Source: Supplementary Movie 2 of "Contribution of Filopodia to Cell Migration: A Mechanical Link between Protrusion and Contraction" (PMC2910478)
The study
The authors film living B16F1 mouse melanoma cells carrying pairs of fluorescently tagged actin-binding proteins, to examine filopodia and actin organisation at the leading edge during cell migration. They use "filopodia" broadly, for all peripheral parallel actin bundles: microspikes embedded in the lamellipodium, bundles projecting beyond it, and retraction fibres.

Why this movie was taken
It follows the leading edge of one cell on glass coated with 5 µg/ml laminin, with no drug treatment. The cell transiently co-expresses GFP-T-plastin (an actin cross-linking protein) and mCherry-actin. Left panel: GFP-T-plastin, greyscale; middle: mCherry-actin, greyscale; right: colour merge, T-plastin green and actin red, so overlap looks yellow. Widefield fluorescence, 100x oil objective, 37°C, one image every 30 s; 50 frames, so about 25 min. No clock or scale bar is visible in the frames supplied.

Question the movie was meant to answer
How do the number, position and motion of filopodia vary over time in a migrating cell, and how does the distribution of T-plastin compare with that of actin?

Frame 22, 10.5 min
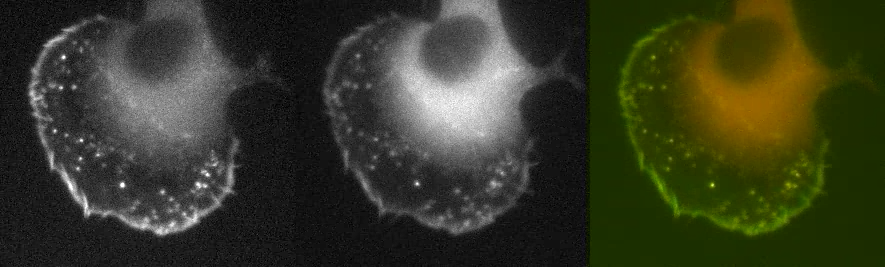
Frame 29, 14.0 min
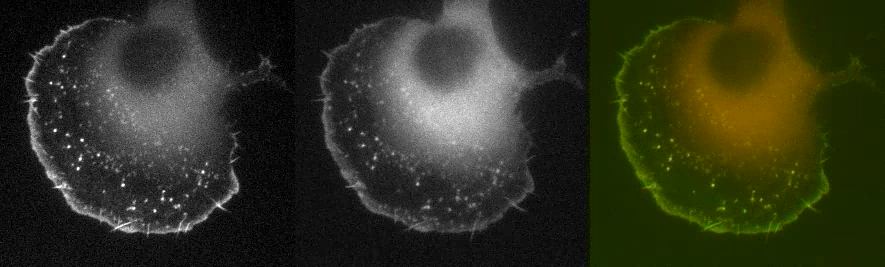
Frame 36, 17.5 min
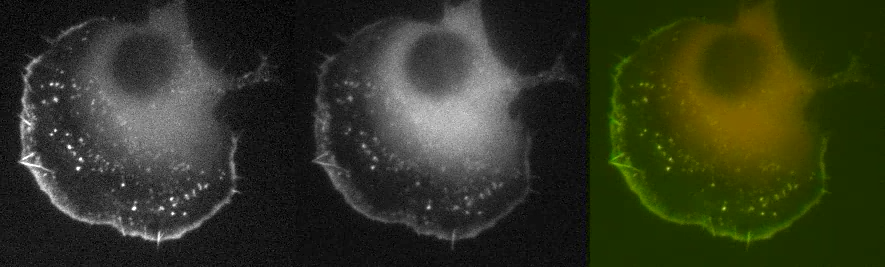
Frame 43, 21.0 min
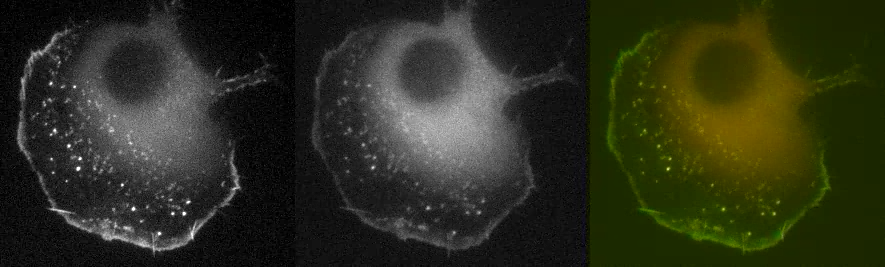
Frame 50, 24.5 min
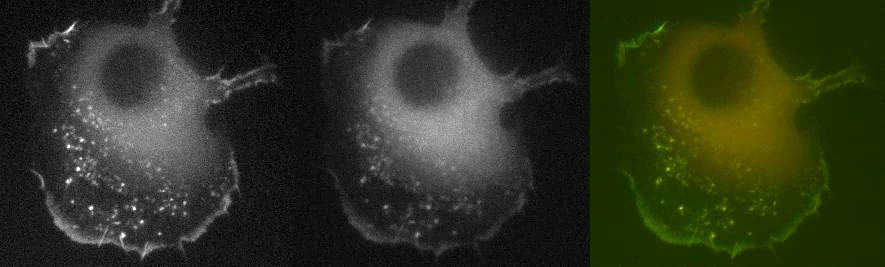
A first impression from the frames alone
The densest field of puncta changes place, apparently following the part of the edge that is faltering. Seen: around 10.5-11.5 min puncta are crowded behind the lowest margin and its far side, after a local stall and re-bulging of the edge. By 23.0-24.5 min the most conspicuous cluster lies behind the mid flank, next to the collapsed rim. Individual bright puncta mostly hold position, so this is probably new appearance and loss at different sites, not movement of the whole field. Inference: filaments, Arp2/3 or signalling freed by a weakening lamellipodium may favour punctate actin assembly behind it. It is established that different actin networks can compete for monomer and nucleators, but not that they do so here.

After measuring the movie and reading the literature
Actin dots crowd one retracting flank, once
In one crawling melanoma cell a larger share of small actin/T-plastin dots lay behind one side of the front around the time that side collapsed, but this was one event, focus changes confound the earlier one, and no general rule linking dots to a failing edge was established.

Tests that could not be run come first: no Arp2/3, N-WASP, cortactin or adhesion label exists for this cell, and the frames around the first rim weakening (39-42) are out of focus, so neither cause nor order can be established. The claimed rule, that puncta follow a faltering edge, is not supported; one of the two claimed episodes, in one cell, survives as an observation.

The foci are real structures containing T-plastin and actin. Focus is the main trap: one refocus lifts the count from 19 to 84. At 10.5-11.5 min the far-lower lamella looks crowded, but its window held similar numbers from frame 9, while the flank faded and returned to parity on refocusing at frame 29. The field is long-standing; blur contributes to its prominence, though not demonstrably all of it.

The late episode is better. The flank box held 15 of 84 spots at frame 35, 31 of 97 at frame 43 and 43 of 102 at frame 47 at similar sharpness. Tracked spots barely drift, so they change locally. Against this, frame 35 is a low point, bright spots do not increase, the mCherry count is erratic, spots elsewhere decline after frame 45, and the sector shrinks. In the upper flank, spots rose and then disappeared with the rim.

The general link is weak and mixed. At zero lag births track neither edge velocity nor rim brightness. Eight of 28 lagged correlations fall outside a small rotation range, all negative; the larger ones have spots preceding a dimmer, slower edge by 1-2 min, the reverse of the proposed order, and may come from the late event alone. Within frames 29-40 the rim correlation is positive. Birth rates do differ between sectors and are high in the flank, which favours a local process. Spots are not over-represented beside retracting edge in three movies, a weak test.

No repeat was quantified in five other movies. By eye, f5 and f9 show crowding by a ruffle or notch, but other f9 fields sit behind a bright rim. Movie 1 cannot decide, because spots fade with focus.

Figures 3 and 4 print these dots without comment; the text does not discuss them. Edge-independent actin spots are known in B16 cells (PMC3206032). What remains new is a single local coincidence, worth repeating in TIRF at fixed focus.

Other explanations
1. Material or signalling freed by a weakening lamellipodium promotes puncta. Required tests: edge loss precedes births (order not resolvable; frames 39-42 soft); Arp2/3, N-WASP or monomer labels (absent). For: late flank gain; births lower where the edge was faster 4 frames before (rho -0.153), births v rim 6 frames before -0.092, spot number v velocity 6 frames before -0.196, all just outside rotation range; visual cases in f5 and f9. Against: stronger links run the other way in time (rival 2); frames 29-40 births and numbers correlate positively with rim (rho 0.215, P=0.04; 0.241, P=0.02); share of puncta beside retracting edge is below the band share, 11 v 25% main, 22 v 26% f5, 15 v 50% f9 (weak because rear and lateral edges are included). Likelihood 0.12.
2. Puncta precede or mark a lamella about to lose its rim (adhesion or mechanical change). For: spot number correlates with a dimmer rim 2 and 4 frames later (-0.201, -0.272) and a slower edge 2 and 4 frames later (-0.148, -0.219); births with rim 4 frames later -0.175; number v rim within frames 43-50 rho -0.287, P=0.04. Against: small effects, only nine rotations, autocorrelated, probably driven by the one late event; no adhesion marker; a check next-4-frame share beside retracting edge is low (8 v 21%, 18 v 21%, 29 v 47%). Likelihood 0.16.
3. Optics: focus and thickening. For: fourfold focus effects; only dim spots increase; flank background and LoG noise rise (50->70; 6.0->7.5), which could add false dim detections. Against: elsewhere counts do not rise at matched sharpness; most spots are trackable. Likelihood 0.12 for the late event, much more for the early one.

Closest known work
Nearest opened: PMC3206032 (passages): ventral F-actin spots and waves, edge-independent, in U2OS, MEF and B16-F10 melanoma; integrin-linked; forming at random ventral sites. Same: actin spots away from the edge in B16 cells. Differs: moving spots or waves in TIRF; ours are largely stationary. Left as new: only one local coincidence of more dim spots with flank collapse; not a mechanism.
Abstracts only, not opened: PMC2639383 (Arp2/3 puncta in lamellipodia and filopodia), PMC4370635 (ventral actin rosettes), PMC5364437 (formins in B16-F1 lamellipodia), PMC4167701 (filopodia adhesions mature with local lamellipodial advance and retraction).

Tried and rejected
Raw whole-cell counts (focus-dominated). Area-normalised peak location (jumps to small zones and edge features). Lagged births and numbers against edge velocity and rim: weak negatives, 8 of 28 outside range, not accepted as a rule; my first draft wrongly counted two. Inward compaction (no drift). Three-movie retracting-edge test: masks include rear and lateral edges. Movie 1 as counterexample (rejected: focus). Limits: edge radius saturates at 150 px on the left flank late in the film, biasing late velocities; no spike-in test of the detector; no labels; no TIRF or fixed focus.

